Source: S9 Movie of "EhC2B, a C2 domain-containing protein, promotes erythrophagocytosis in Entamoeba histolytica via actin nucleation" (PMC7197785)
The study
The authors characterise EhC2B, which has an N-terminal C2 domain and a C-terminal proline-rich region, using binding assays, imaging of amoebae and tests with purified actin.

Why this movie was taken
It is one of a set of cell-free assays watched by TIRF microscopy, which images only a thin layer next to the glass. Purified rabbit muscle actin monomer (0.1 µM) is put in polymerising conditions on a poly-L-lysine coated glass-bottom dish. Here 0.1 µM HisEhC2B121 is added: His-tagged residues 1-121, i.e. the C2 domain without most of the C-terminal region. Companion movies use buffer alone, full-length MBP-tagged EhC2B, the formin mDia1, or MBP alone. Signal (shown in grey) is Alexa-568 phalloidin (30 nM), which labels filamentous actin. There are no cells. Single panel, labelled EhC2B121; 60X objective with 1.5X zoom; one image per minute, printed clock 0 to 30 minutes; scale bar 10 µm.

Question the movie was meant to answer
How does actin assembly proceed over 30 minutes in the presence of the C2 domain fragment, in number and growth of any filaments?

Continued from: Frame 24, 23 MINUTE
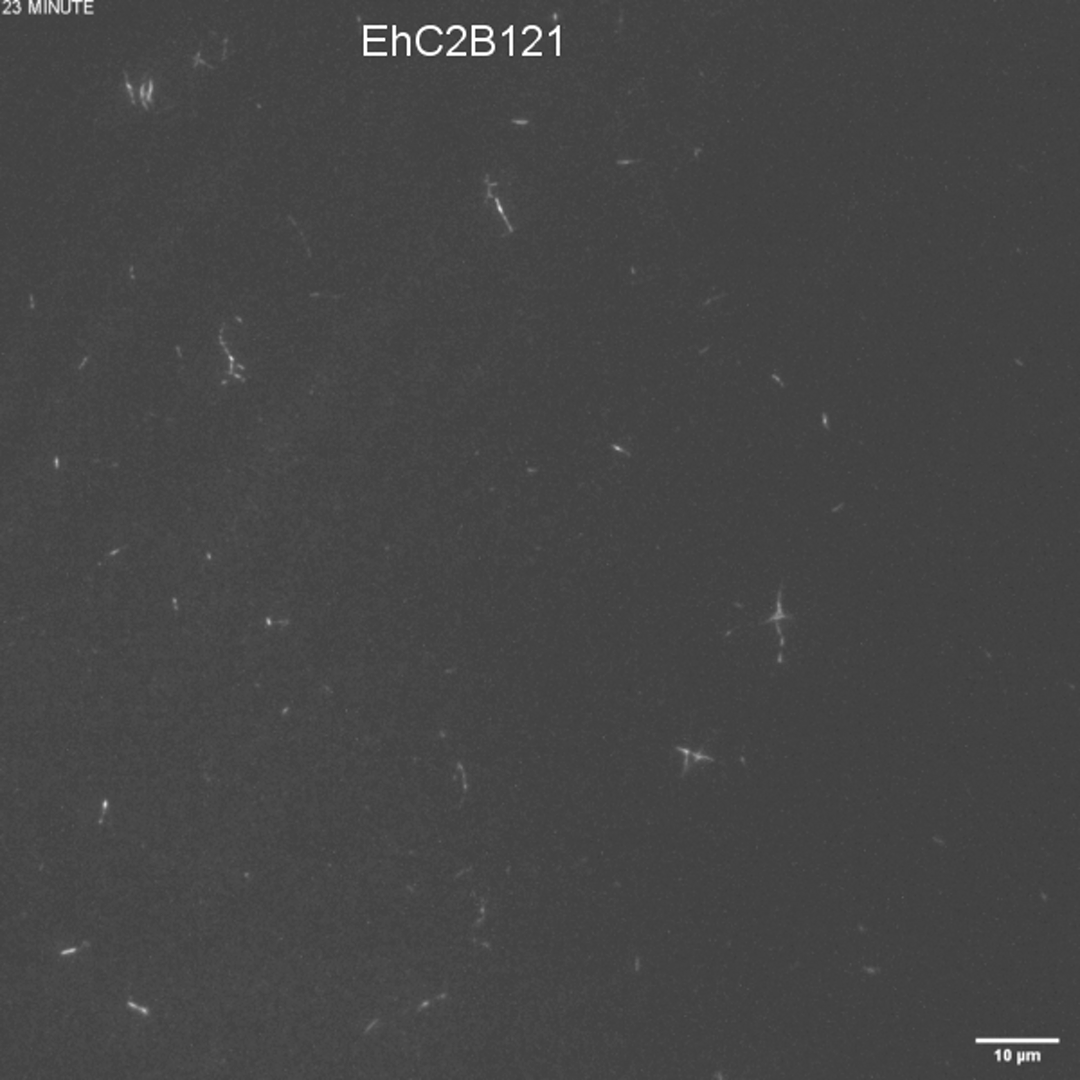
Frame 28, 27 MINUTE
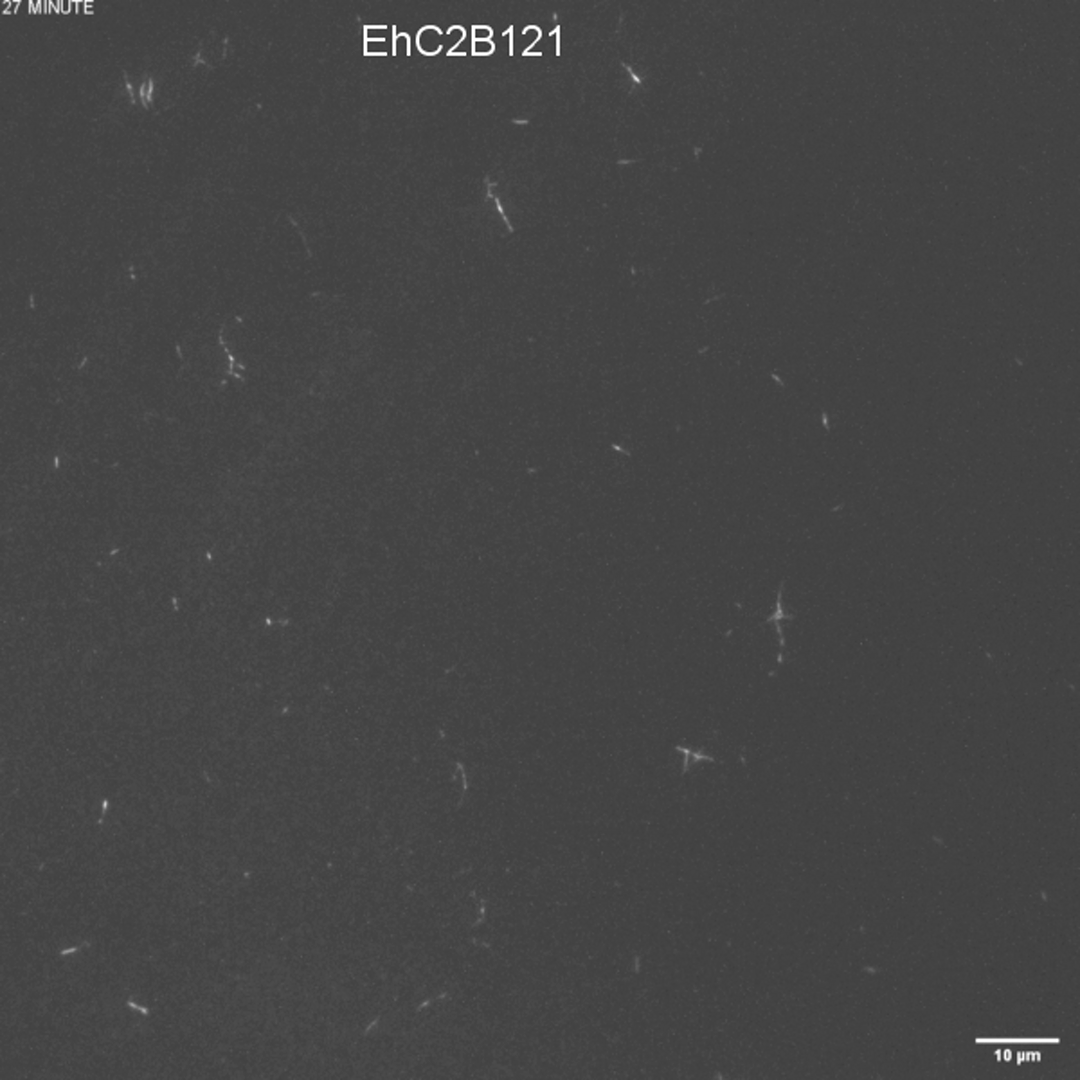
Actin at the glass remains on its plateau, with one clear arrival and slow dimming of what is already held. A bright rod about 3 µm long, with a thin side strand, is absent at 23 minutes, present at 24 and still in place at 27; a fainter extension of roughly 1 µm shows at one end by 25 and then stays. Monomer addition could not build this in a minute, so the rod was probably captured from solution, possibly as a small bundle, and its free end settled afterwards. The tip of its side strand lies on a faint speck first visible at 22 minutes. This arrival too therefore begins beside held polymer, perhaps at an end that was tethered first. Solution still contains some polymer.

Older rods and the multi-armed clusters keep their outlines but look a little weaker, and one thin filament has lost much of its visible length. Even the rod that landed at 22 minutes loses about 30% of its signal without shortening. Fading without a change of shape in old and new polymer alike suggests bleaching, perhaps with a small focus change, rather than loss of subunits; the thin filament may instead be partly detaching. A few faint specks appear, but isolated filaments do not measurably elongate, so the C2 fragment still shows no sign of a late nucleation phase.

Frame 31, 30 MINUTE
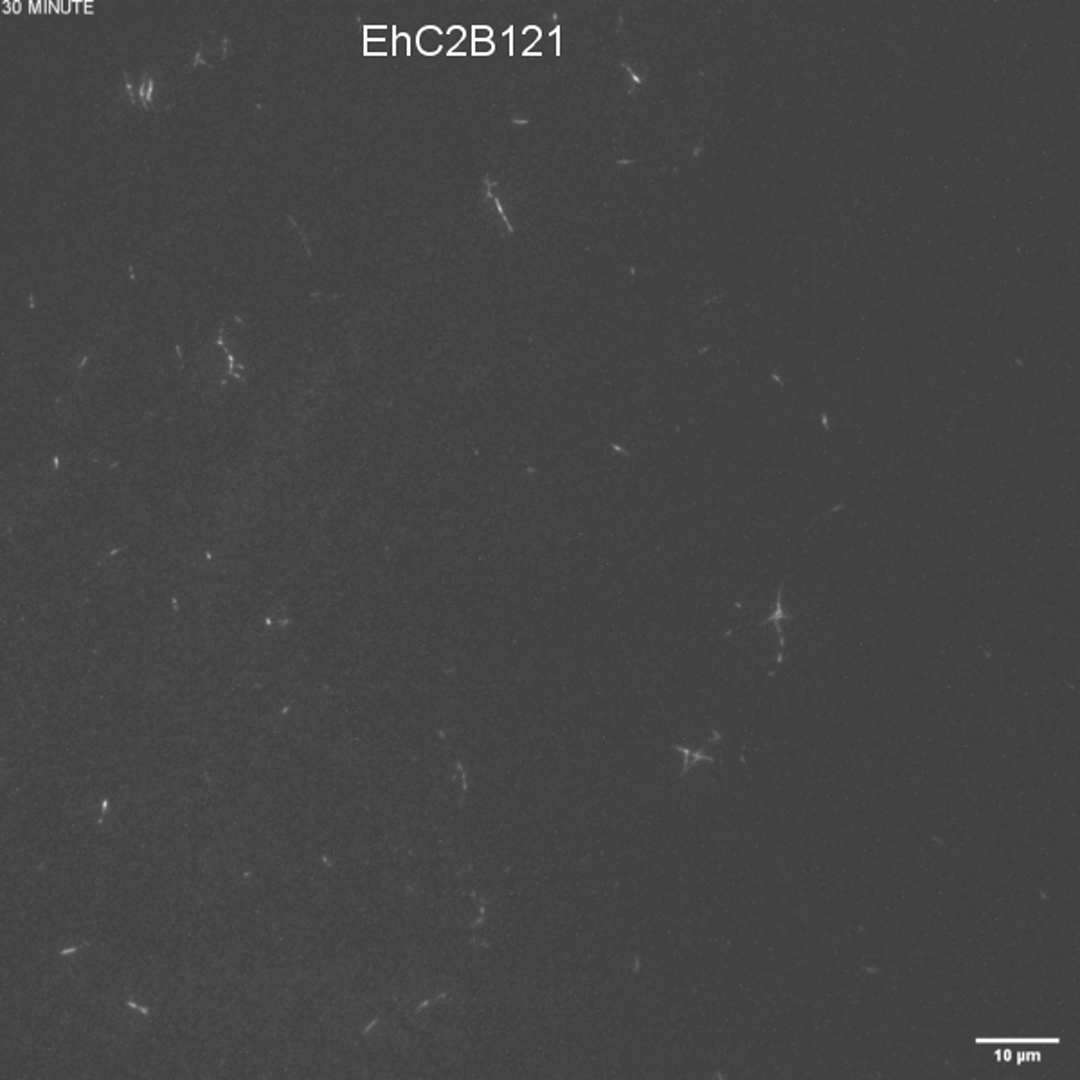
Actin assembly ends the 30 minutes on its plateau, with a few additions beside polymer already held. At 28 minutes a hooked piece of about 1 µm, joined by a faint thread, comes into focus beside the bent multi-armed cluster, where only an unsteady haze showed before; this looks like a loose arm settling. At 29 a bright node lands on the long arm of the branched-looking cluster, and a bright piece appears about 1 µm from a faint speck that stays in place. All are too abrupt for monomer addition at 0.1 µM, so capture or settling of a loose end is likelier. Rods and clusters otherwise keep their lengths and positions, while some thin strands remain dim.

Over the whole movie, the C2 fragment is accompanied by 75 to 105 captured pieces, depending on the threshold, and several clusters, but no sustained nucleation or measurable elongation at the glass. In the companion movies, buffer alone ends with about as many pieces (roughly 85), whereas full-length EhC2B gives 330 to 410. The C2 domain alone therefore shows no gain in filament number over buffer, which fits a need for the C-terminal region. It does not prove it: each movie is one field, and weak activity in solution could be missed. The clusters also form without the fragment, so they are no evidence that it cross-links.

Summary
Actin filaments begin from unstable nuclei and then elongate, mainly at the barbed end. At 0.1 µM, close to or slightly below the barbed-end critical concentration (0.15-0.2 µM in PMC4375888), both steps should be slow. Phalloidin reports polymer and also stabilises it, and polylysine probably holds it at the glass.

At 0 minutes the field is almost empty. By 4 minutes nearly 50 specks and short rods are present, including filaments of 5-7 µm that appear within one interval, so they were most likely captured from solution. A branched-looking cluster forms by 7 minutes. Between 10 and 15 minutes, larger kinked and multi-armed assemblies arrive, some gaining arms stepwise. Polymer signal at the glass peaks at about 12 minutes, at nearly three times its 4-minute value, and then slowly falls while held pieces keep their lengths, as bleaching would do. A few pieces still arrive, for example at 19, 22, 24 and 28-29 minutes, almost always beside polymer already held. The buffer movie ends with a similar number of pieces.

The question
With the C2 fragment present, actin forms sparse polymer: pieces rise from nearly none at 0 minutes to nearly 50 at 4, 60-70 at 7 and 70-85 by 11-12, then change little (75-105 at 30, depending on the threshold). Growth of individual filaments is not measurable; the bright 5 µm filament and short rods keep their lengths, while abrupt arrivals account for most new polymer. Counted the same way, buffer alone gives roughly 85 at 30 minutes and full-length EhC2B 330-410. The mDia1 movie also has hundreds of filaments, and the MBP movie has few pieces but long tangles. So the C2 domain without most of the C-terminal region shows no rise over buffer in this layer, in contrast to the full-length protein. Each condition is one field, exposure may differ, and polymer in solution is unseen, so a weak effect in either direction cannot be excluded.

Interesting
First, actin gathers into multi-armed clusters, and new pieces often settle beside held polymer (7-15, 17-19 and 28-29 minutes). At 12-15 minutes about two thirds of new pieces lie within 1.5 µm of held polymer, a zone covering about 7% of the glass. The buffer and MBP movies also form clusters, so the fragment is not required. I am confident of that and unsure whether tangles form in solution or at the polylysine. The same assay on a neutral surface, and low-speed sedimentation with and without fragment, would test this.

Second, filaments of 5-7 µm are present by 3-4 minutes, too long for elongation at 0.1 µM from a fresh start. They may come from preformed oligomers, end-to-end joining or assembly before imaging. I am fairly sure simple growth is insufficient. Gel-filtered actin, a timed mixing step and a two-colour joining assay would separate these.

Third, held filaments stay nearly constant in length, yet several of the earliest specks become two to three times brighter, or more, by about 10 minutes. Phalloidin, here at only 30 nM, is probably still loading onto them, so brightness does not measure growth; short pieces joining from the side are an alternative. The ends may be near balance with monomer, blocked by polylysine, or capped by the fragment; the last is speculative. Directly labelled monomer at higher concentration on sparsely tethered filaments, with and without fragment, would distinguish these.

